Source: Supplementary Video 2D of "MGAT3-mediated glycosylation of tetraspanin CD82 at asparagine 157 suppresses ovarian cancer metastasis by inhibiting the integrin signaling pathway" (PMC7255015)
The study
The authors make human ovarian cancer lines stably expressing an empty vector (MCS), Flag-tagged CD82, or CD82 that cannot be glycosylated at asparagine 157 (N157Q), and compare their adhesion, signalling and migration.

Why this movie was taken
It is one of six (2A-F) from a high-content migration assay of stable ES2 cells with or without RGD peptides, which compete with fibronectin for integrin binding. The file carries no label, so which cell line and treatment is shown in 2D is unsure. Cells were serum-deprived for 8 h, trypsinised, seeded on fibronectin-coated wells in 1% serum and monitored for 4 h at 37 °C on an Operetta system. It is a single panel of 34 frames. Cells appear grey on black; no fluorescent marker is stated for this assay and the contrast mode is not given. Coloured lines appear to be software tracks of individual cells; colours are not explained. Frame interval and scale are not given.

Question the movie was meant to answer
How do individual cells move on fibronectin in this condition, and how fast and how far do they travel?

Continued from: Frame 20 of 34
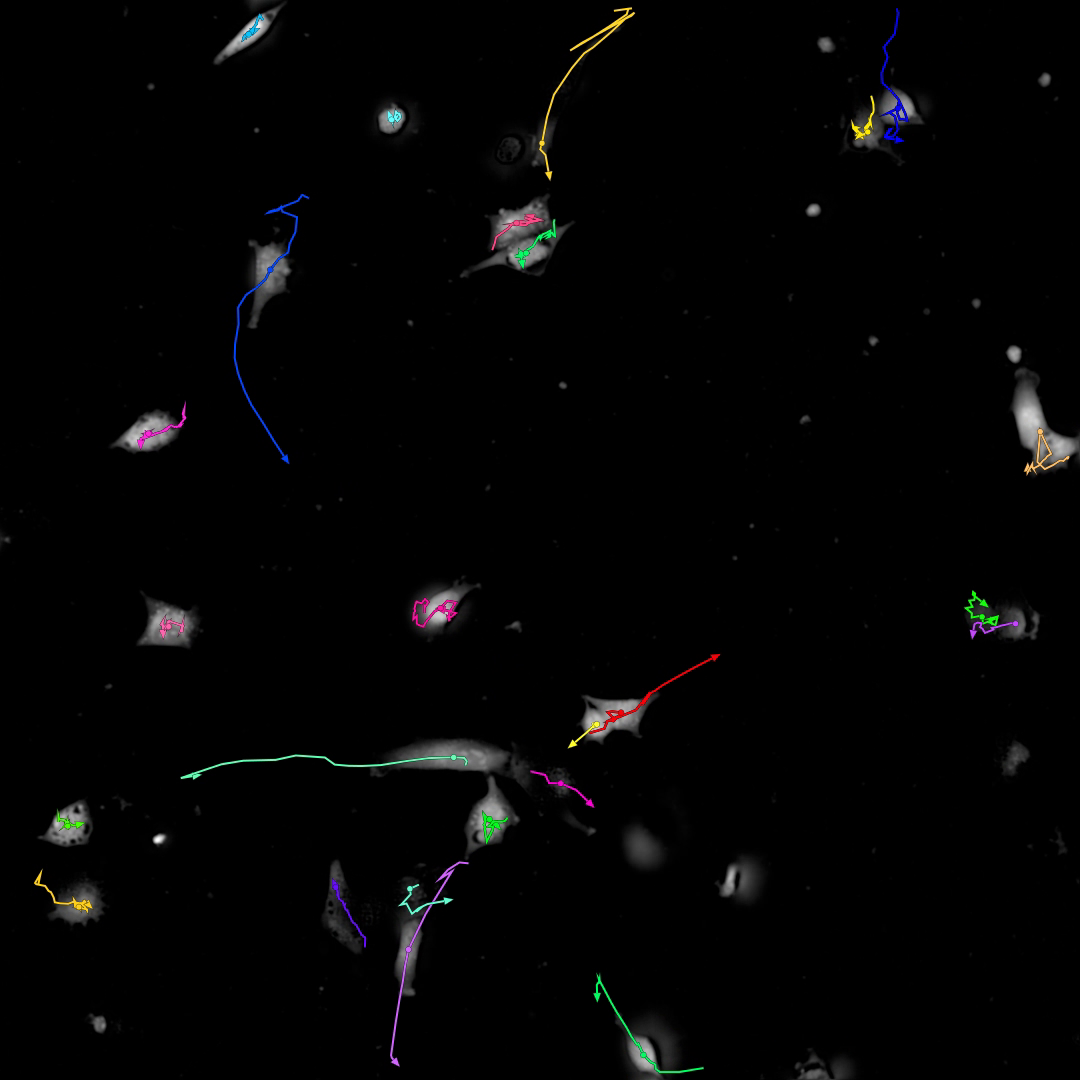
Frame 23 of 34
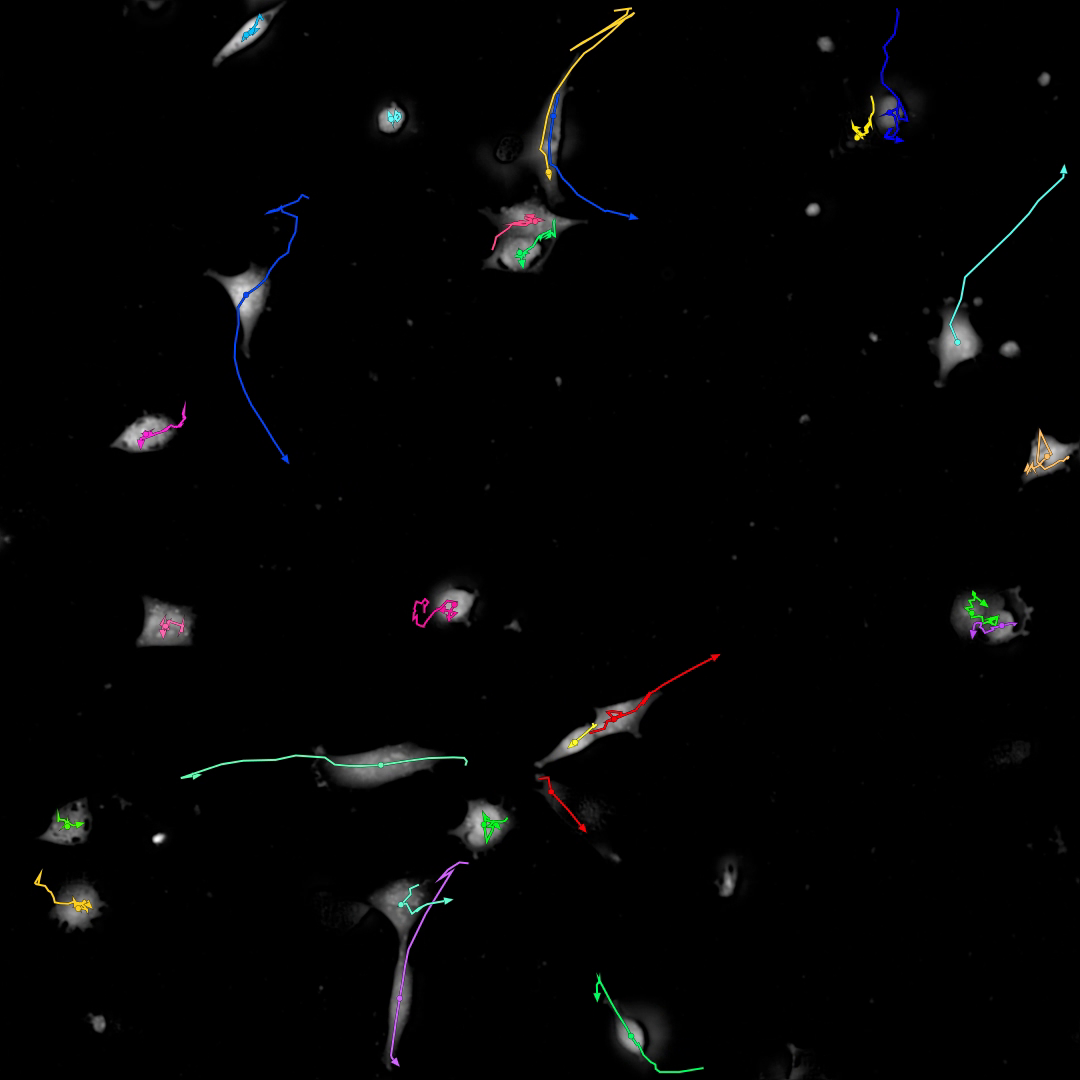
Cells that were in contact are now letting go and migrating apart, while one traveller arrives. At the far edge, the upper cell thins its join with its partner to a strand, breaks free, swings round and travels about a body length inward, while the partner stays put. The software restarts its track repeatedly, so no single path records this run. In the central spindle, a second elongated body slides out from the first. Two bodies seemed to lie together here before the spindle formed, so parting of overlapping cells is likelier than division. The spindle from the upper edge becomes fully visible again and its front reaches the upper cluster, split between two tracks.

The long cell of the former chain glides steadily away from its neighbours, keeping its axis, as expected when frontal adhesion and rear release are balanced. The neighbour it leaves draws in its pointed end and turns compact and spiky. The lower spindle lengthens downward, its thin tail meeting a broad cell that re-emerges, probably after contrast loss.

The upper-left cell compacts again, then pushes out a side process, repeating its contraction–protrusion cycle. The middle cell withdraws its long process and becomes compact with short points, so that front did not last.

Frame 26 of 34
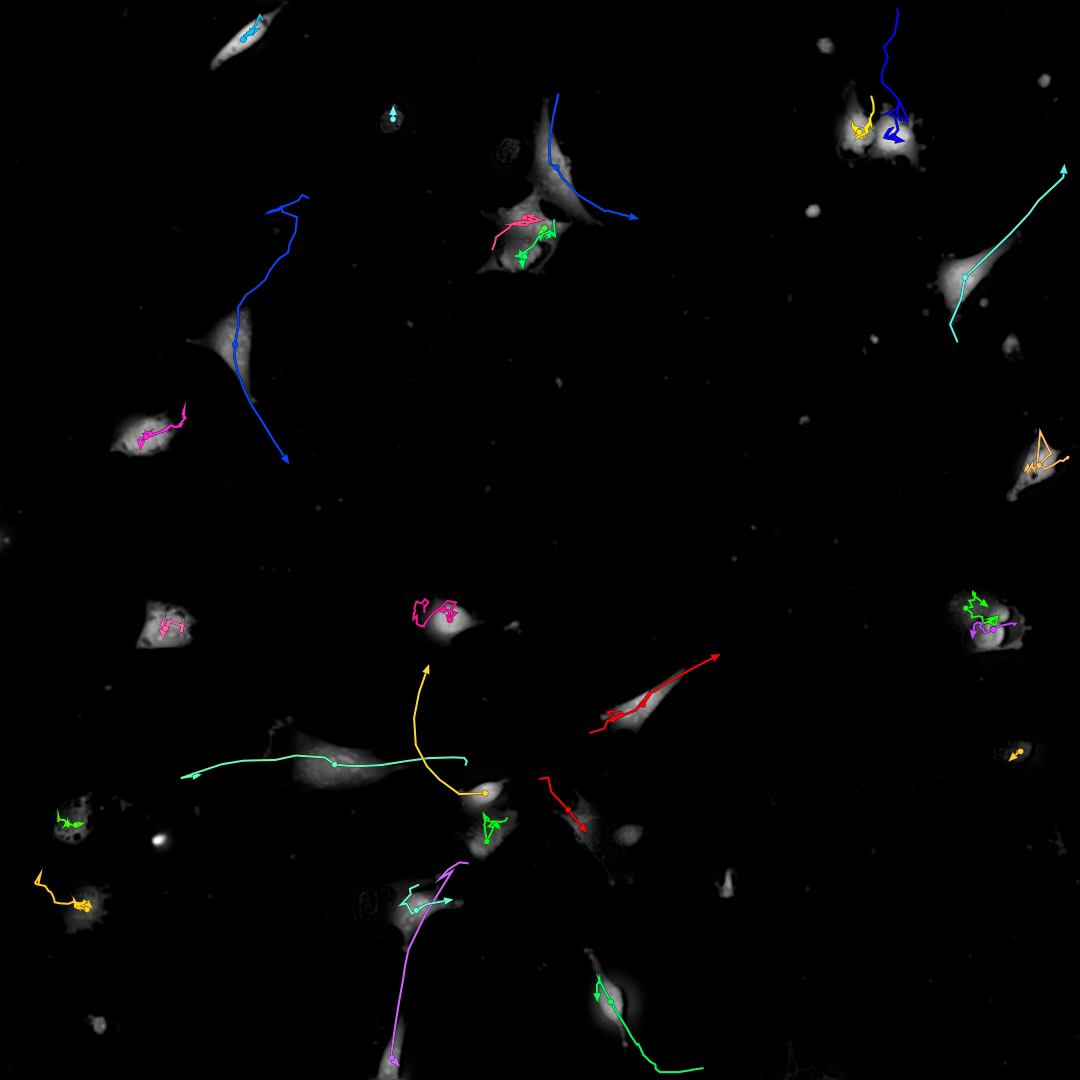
Cells that had overlapped now separate fully and crawl off in opposite directions, so each has its own working axis. In the central spindle, the join breaks first. The lower body then slides about a body length toward its spiky neighbour, shortening into a bright oval as it arrives, while the other narrows and extends a tip the opposite way. The software splits the oval's run among several tracks, which would underestimate its path. The long spindle that came from the upper edge meets the upper cluster and does not stop: its front turns along the cluster's side while its tail draws in, so contact seems to steer it.

The gliding cell broadens and dims at its front while its rear tapers, consistent with a thin Rac-driven lamella pulling on fibronectin adhesions. The far-edge cell reverses, heading outward behind a new long tip, so its direction is not persistent. The haloed cell at the bottom extends processes from both ends and moves up its path, and the rounded upper-right cell spreads again. These recoveries make mitosis unlikely for both. The rounded cell at the top, which had blebbed and never re-spread, loses its signal abruptly but keeps its textured outline in place. This is contrast loss rather than detachment, and the cell may be dying.

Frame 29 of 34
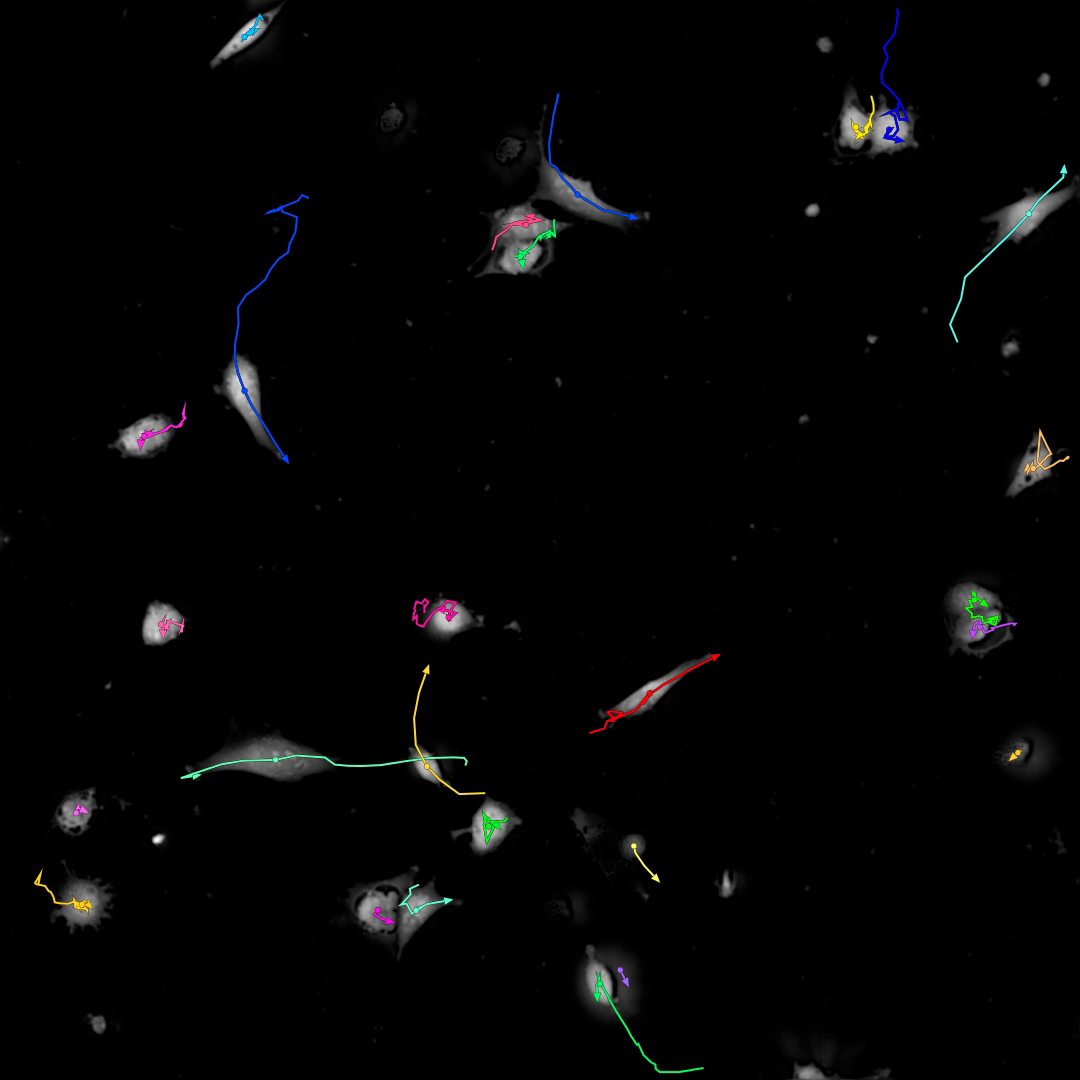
Several cells now settle competition between protrusions in favour of one front, then migrate behind it. The upper-left cell first withdraws its side process, becoming a teardrop, and then lengthens its lower tip as the body follows. Rac activity focused at one end and myosin contraction elsewhere would explain this order. The long spindle from the upper edge swings past the upper cluster, trailing a thin tail, while the far-edge cell keeps its new outward course, so its earlier reversal was a lasting turn.

The gliding cell narrows its broad front to a point without losing direction. The oval slips past its spiky neighbour and stays compact as it moves roughly half a body length per frame, so marked elongation is not required for travel here.

In contrast, the four-cornered cell draws in its corners and rounds on the spot. The spiky neighbour also stays put, but becomes angular with a few longer points, so it remains anchored. The lower spindle has left the field, truncating its track. A textured cell beside the broad cell reappears abruptly where a faint trace remained, again favouring contrast recovery over fresh spreading.

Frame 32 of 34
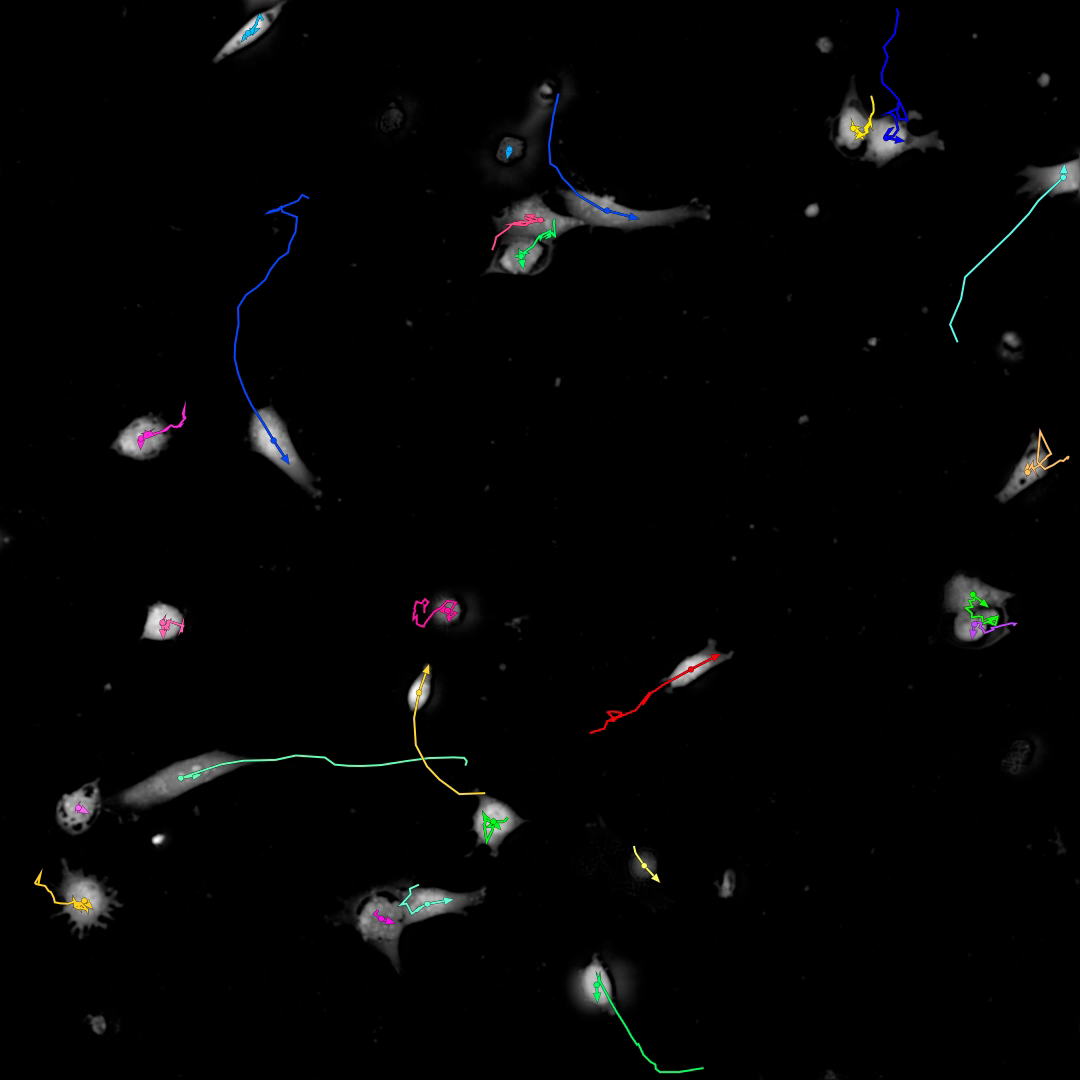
The cells with an established front now convert protrusion into net movement, chiefly by releasing their rears. The central spindle creeps forward while still long, then abruptly pulls in its tail and shortens, as expected when myosin tension breaks rear adhesions while the front holds. The long spindle from the upper edge also loses its trailing tail as a long process advances past the upper cluster. The upper-left cell keeps its axis at a steadier pace.

The gliding cell bends its course and brings its front close to the perforated-looking neighbour, whose dark spots may be vacuoles; firm contact is unclear. The oval travels more than a body length while compact and haloed, at a steady pace and with a small process pointing ahead. Crawling on weak, rapidly renewed adhesion is therefore likelier than drift, although drift is not excluded.

The middle cell, angular until now, turns small, dim and haloed within one frame, probably losing grip again. One lower cell nearly vanishes and returns elongated, so contrast loss still mimics detachment. The far-edge cell is leaving the field, cutting short its track.

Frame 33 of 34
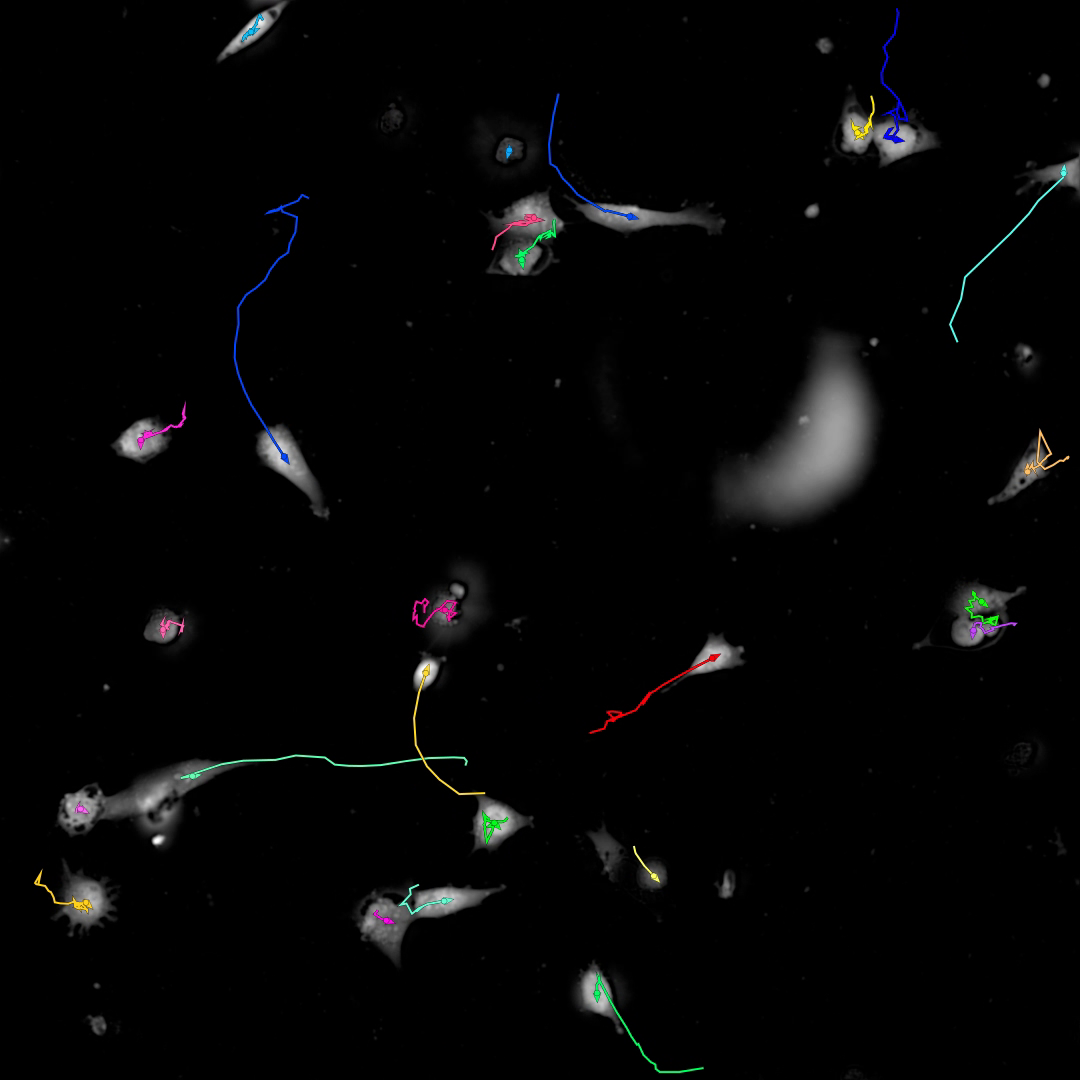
The central spindle is rebuilding its front after releasing its rear: the shortened body opens into a broad, several-pointed fan and leaves a thin tail behind. Rac-driven actin assembly on new integrin adhesions would explain this. The long spindle from the upper edge breaks its last join with the upper cluster and keeps its long leading process, while the upper-left cell takes another short step. The oval keeps its earlier pace, about half a body length in this frame, and now carries several small points at its front, which again favours active crawling over drift.

The gliding cell's front now appears to touch its perforated neighbour. A rounded body overlaps its flank, probably a cell drifting in. The right-hand pair sends thin processes outward on both sides.

In contrast, the rounded four-cornered cell turns dim, knobbly and haloed, so it is probably blebbing or losing its grip. The middle cell also becomes knobbly, with a small rounded body beside it, either a large bleb or a cell drifting past. The huge smooth crescent is too large and too sudden to be a spreading cell; it is probably out-of-focus material or a reconstruction artefact.

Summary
ES2 cells crawl by gripping fibronectin through integrins, pushing an actin-driven front forward and releasing the rear with myosin tension. These molecular steps are inferred from other systems, because only cell shape and position are visible. The last frame repeats the one before, so 33 distinct images over 4 h would be about 7.5 min apart. Over frames 1–5, many compact cells flattened and chose an axis; a faint, very thin cell was already crawling. By frames 9–12 some cells advanced, while others rounded, including the upper-left spindle. During frames 15–20 several recovered, and that cell re-spread and migrated. From frame 14 to 23 a spindle crawled in from the upper edge to the upper cluster, then turned along it and had left it by frame 33. From frames 20–26 overlapping cells separated and a long cell glided steadily away from its neighbours. In frames 26–33 persistent movers settled on one front. Meanwhile the top spindle and several other cells stayed nearly in place. Adhesion was thus gained and lost cell by cell, but many abrupt fadings were contrast loss, since outlines stayed in place. No division was confirmed.

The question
The movie answers this partly. Motility is very uneven. The very thin cell appears to travel farthest, its nucleus ending about two and a half of its own long body lengths from its start; the software broke it into several short tracks. The upper-left cell travels roughly three to four body lengths, mostly after frame 12. The upper-edge spindle covers about two long body lengths from frame 15 to 33, and the gliding cell about two and a half between frames 20 and 32, perhaps 90 min. The oval covers about three and a half short body lengths from frame 26 to 33, at a steady pace, and the central spindle advances mainly after frame 23. In contrast, the top spindle and the perforated cell barely shift. Real speeds cannot be given without scale and interval, and split, restarted or truncated tracks distort path lengths. Video 2A of the same assay holds more cells and about three times as much track by the end, but both files are unlabelled. CD82 status and RGD are therefore not identified here, and their effects cannot be judged.

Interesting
Rounding preceded renewed migration in some cells: the upper-left cell was haloed at frame 12, spread by frame 20 and then moved directionally. Cells may reset polarity by briefly weakening adhesion. The sequence is clear in this cell, its cause unsure; image paxillin and a myosin reporter, then inhibit myosin.

The oval moved while compact and bright between frames 26 and 33, unlike the elongated crawlers. This could be weakly adhesive, contractile migration, though drift may have contributed. I am moderately sure it crawled, since its pace was steady and small processes led it from about frame 31. Traction-force or TIRF adhesion imaging, with integrin α5β1 blockade, would test this.

The perforated cell kept dark, rounded spots from frame 12 to 33 and hardly moved. These may be vacuoles or macropinosomes, perhaps from serum deprivation or altered membrane trafficking, or thin regions of the cell. Their persistence is clear, their identity and any link to low motility speculative. Dextran uptake and LAMP1 staining, compared across the MCS, CD82 and N157Q lines, would distinguish these.

